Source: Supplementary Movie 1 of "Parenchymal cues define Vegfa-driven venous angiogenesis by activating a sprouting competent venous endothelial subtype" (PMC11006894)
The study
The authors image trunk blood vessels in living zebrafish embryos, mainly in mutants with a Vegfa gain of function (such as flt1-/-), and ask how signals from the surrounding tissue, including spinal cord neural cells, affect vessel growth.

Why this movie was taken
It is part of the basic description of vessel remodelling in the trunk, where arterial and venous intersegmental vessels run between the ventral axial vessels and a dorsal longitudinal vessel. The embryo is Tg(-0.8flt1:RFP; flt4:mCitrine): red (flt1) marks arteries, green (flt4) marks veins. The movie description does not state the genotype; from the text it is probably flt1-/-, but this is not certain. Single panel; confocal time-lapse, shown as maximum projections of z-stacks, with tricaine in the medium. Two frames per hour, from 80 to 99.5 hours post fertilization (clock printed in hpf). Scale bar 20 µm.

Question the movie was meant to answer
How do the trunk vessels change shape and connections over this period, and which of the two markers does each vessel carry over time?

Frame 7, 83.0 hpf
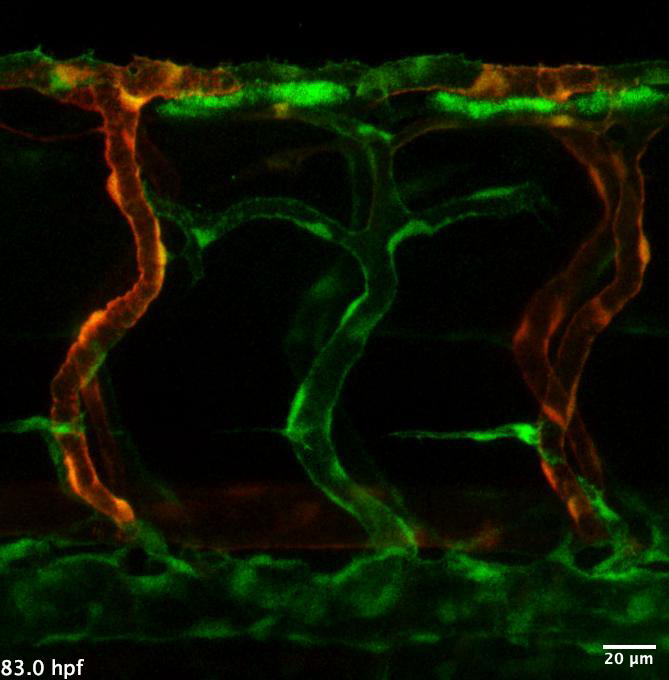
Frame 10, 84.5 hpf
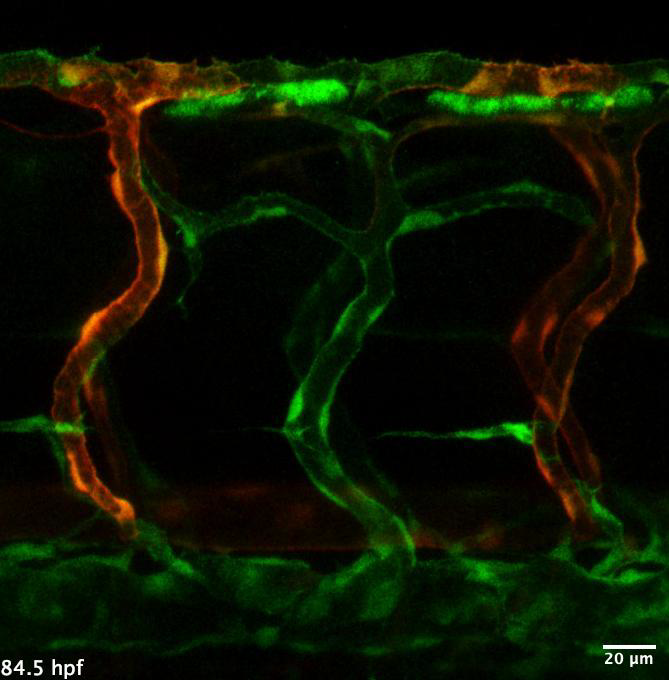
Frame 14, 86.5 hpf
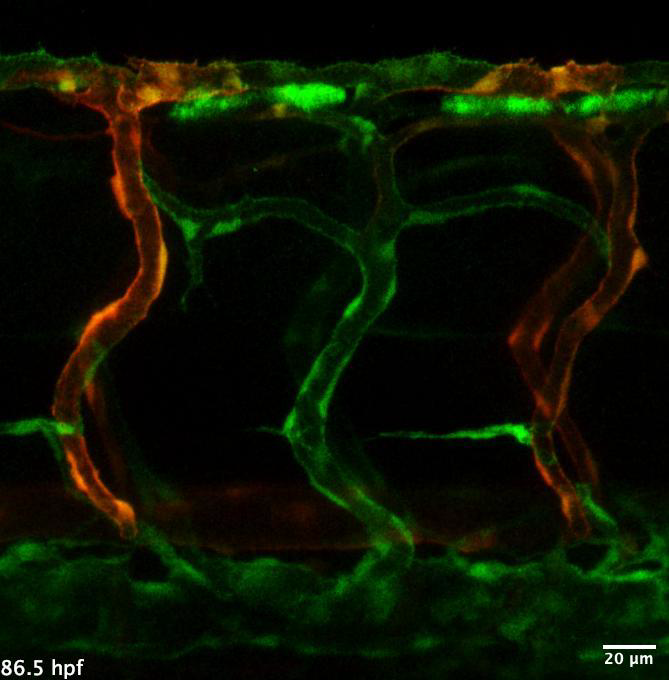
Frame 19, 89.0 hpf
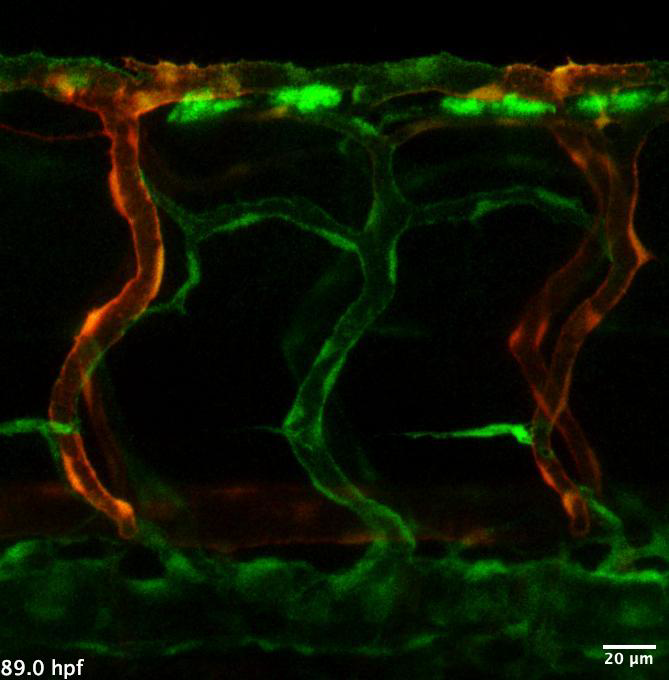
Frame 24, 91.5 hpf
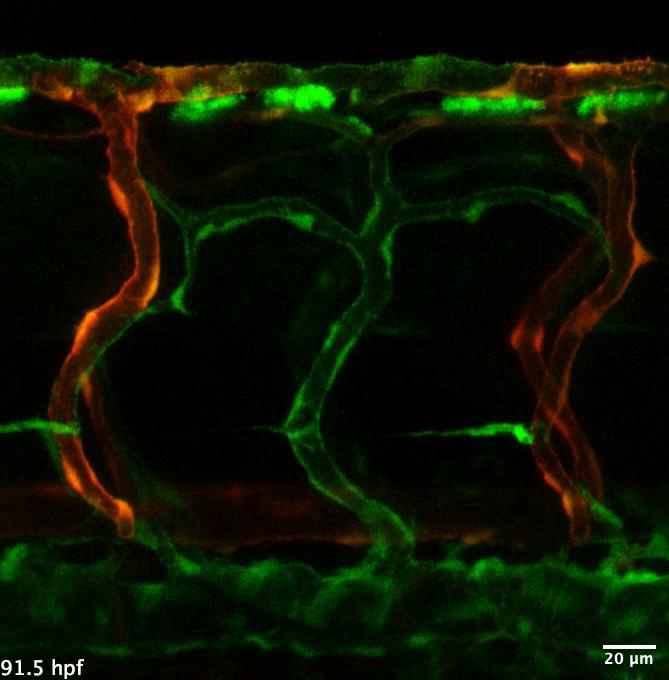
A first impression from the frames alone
Faint flt1 reporter disappears from the dorsal vein wall as an flt4-bright cell enters that stretch. The frames show a thin flt1 line on one wall, clear from about 82 to 88 hpf and lost first near the branches, while an flt4-bright body passes the branch point by 89 hpf and settles there. Arterial flt1 stays strong, so general bleaching is unlikely. A leftover arterial-profile cell may be displaced by a venous cell well after the main trunk remodelling. Loss of reporter in place is the main alternative, but the stable RFP would have to fade within a few hours.

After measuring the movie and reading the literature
Last artery-marked cell sheet leaves a vein
In the one zebrafish trunk vein in view, a thin sheet carrying an artery marker disappears from one side of the vein wall first and the other side a few hours later, as a vein-marked cell takes over its lowest stretch.

When a primary arterial sprout becomes a vein in the zebrafish trunk, its arterial cells are displaced by venous cells climbing from the cardinal vein. The finding suggests that Movie 1 catches a late remnant. It rests on one vein in one embryo, without lineage label, junctions or z-slices, so who moves, and why, is untested.

The red signal is real. Green bleeds into red at about 8% and draws false outlines elsewhere on the vein; after correction, control boxes below the branches are near zero while the dorsal red remains. It falls by 80-95%, against 6-8% in the arteries, so bleaching is not the main cause.

The clearest feature was not in the first description. Until 88 h red is a sheet over the lumen face and right wall as well as the left-wall line. The right half then drops from 5.0 to 0.9 within one hour and to 0.2 by 90 h, while the left half holds at 5.6-5.9 and falls only after 91 h. Across this step the green walls do not shift or dim, which argues against narrowing, focus and uniform fading. An flt4-bright body occupies the lowest third of the left wall from 89 h, after the lower limit of red has begun to rise.

I read this as an arterial sheet changing shape and leaving the vein, probably toward the dorsal segment (about 70%). Several results cut against a simple withdrawal: a fitted fade described the summed profile better than a rigid front; most positions along the vein halve almost together, only the lowest earlier and the top later; the dorsal segment ends just 3% above its first value; the last line dims in place. An intended empty control lost red too, but it contained another moving flt1-positive structure. Two cells losing reporter at different times remain possible.

The process is known. Weijts et al. showed displacement of arterial cells into the dorsal vessel without change of type; Wild et al. found mixed dorsal veins in 43.2%; the source paper shows displacement at 48-68 hpf. Movie 4 fits that by eye; neither it nor Movie 5 covers this age. What remains is a late, one-sided clearing, and even 'late' is uncertain: Supp. Fig. 3a appears to label the same field 72-80 hpf where the movie clock reads 80 to about 88-90. This is a modest further example of known vein remodelling.

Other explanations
1) In-place reporter loss or dilution (about 20%). For: the fade fit above; near-simultaneous half-times at y155-215; the last left line dims without obvious movement. Against: one-sided loss within 1-2 h. It survives if two cells lined the two sides and lost reporter at different times.
2) Narrowing, tilt or focus change (about 5%). For: only projections; a region left of the vein, meant as an empty control, also lost red (3.7 to 0.1 per px, level correlation 0.73 with the right half). Against: that region holds a separate moving flt1+ structure, not haze; boxes right beside the vein are near 0; step-to-step correlation is 0.22; green walls are unmoved across the loss.
3) Another red vessel behind the vein (about 4%). Against: red ends at the vein's own walls and follows the crotch. Single slices are unavailable.
4) Bleed-through or compression (about 1%): makes other thin red lines, not this one.
5) Bleaching: arteries fell 6-8%, so not the main cause. Death: no fragments seen, not tested.

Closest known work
Nearest: PMC6294260 (Weijts 2018; passages opened): venous cells displace arterial cells into the DLAV, by reporters and photoconversion, without trans-differentiation. Same process; differs in age (to about 60 hpf) and in following whole cells.
PMC5234075 (Wild 2017; passages opened): dorsal vISVs mixed in 43.2%, vein-only 48.6%, artery-only 8.2%, tracked 30-60 hpf. Explains why arterial remnants exist; does not follow their loss in the passages read.
PMC6737902 (Geudens 2019; passages opened): primary-ISV cells move dorsally in future veins, at the connection stage.
PMC11006894 (source, opened): displacement at 48-68 hpf.
Left as new: a late, one-sided, partial clearing of a thin remnant in one vein. Other papers were seen in search results only.

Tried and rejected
Rigid-front model: fitted worse than fade. Smooth bottom-to-top order: weakened by fixed boxes, only the ends differ. Dorsal-segment gain as proof of transfer: dropped, +3% against the first frames. 'Empty' control left of the vein: not empty, it contains a moving flt1+ structure; replaced by boxes beside and below the vein. First front detector: noisy from green bleed. Automatic wall trace: jumped in some frames (4 px width at 87.5 h), so widths were not used and the one-sided loss was redone with fixed boxes. Conservation of total red not argued from projections. Movies 4 and 5 judged by eye.

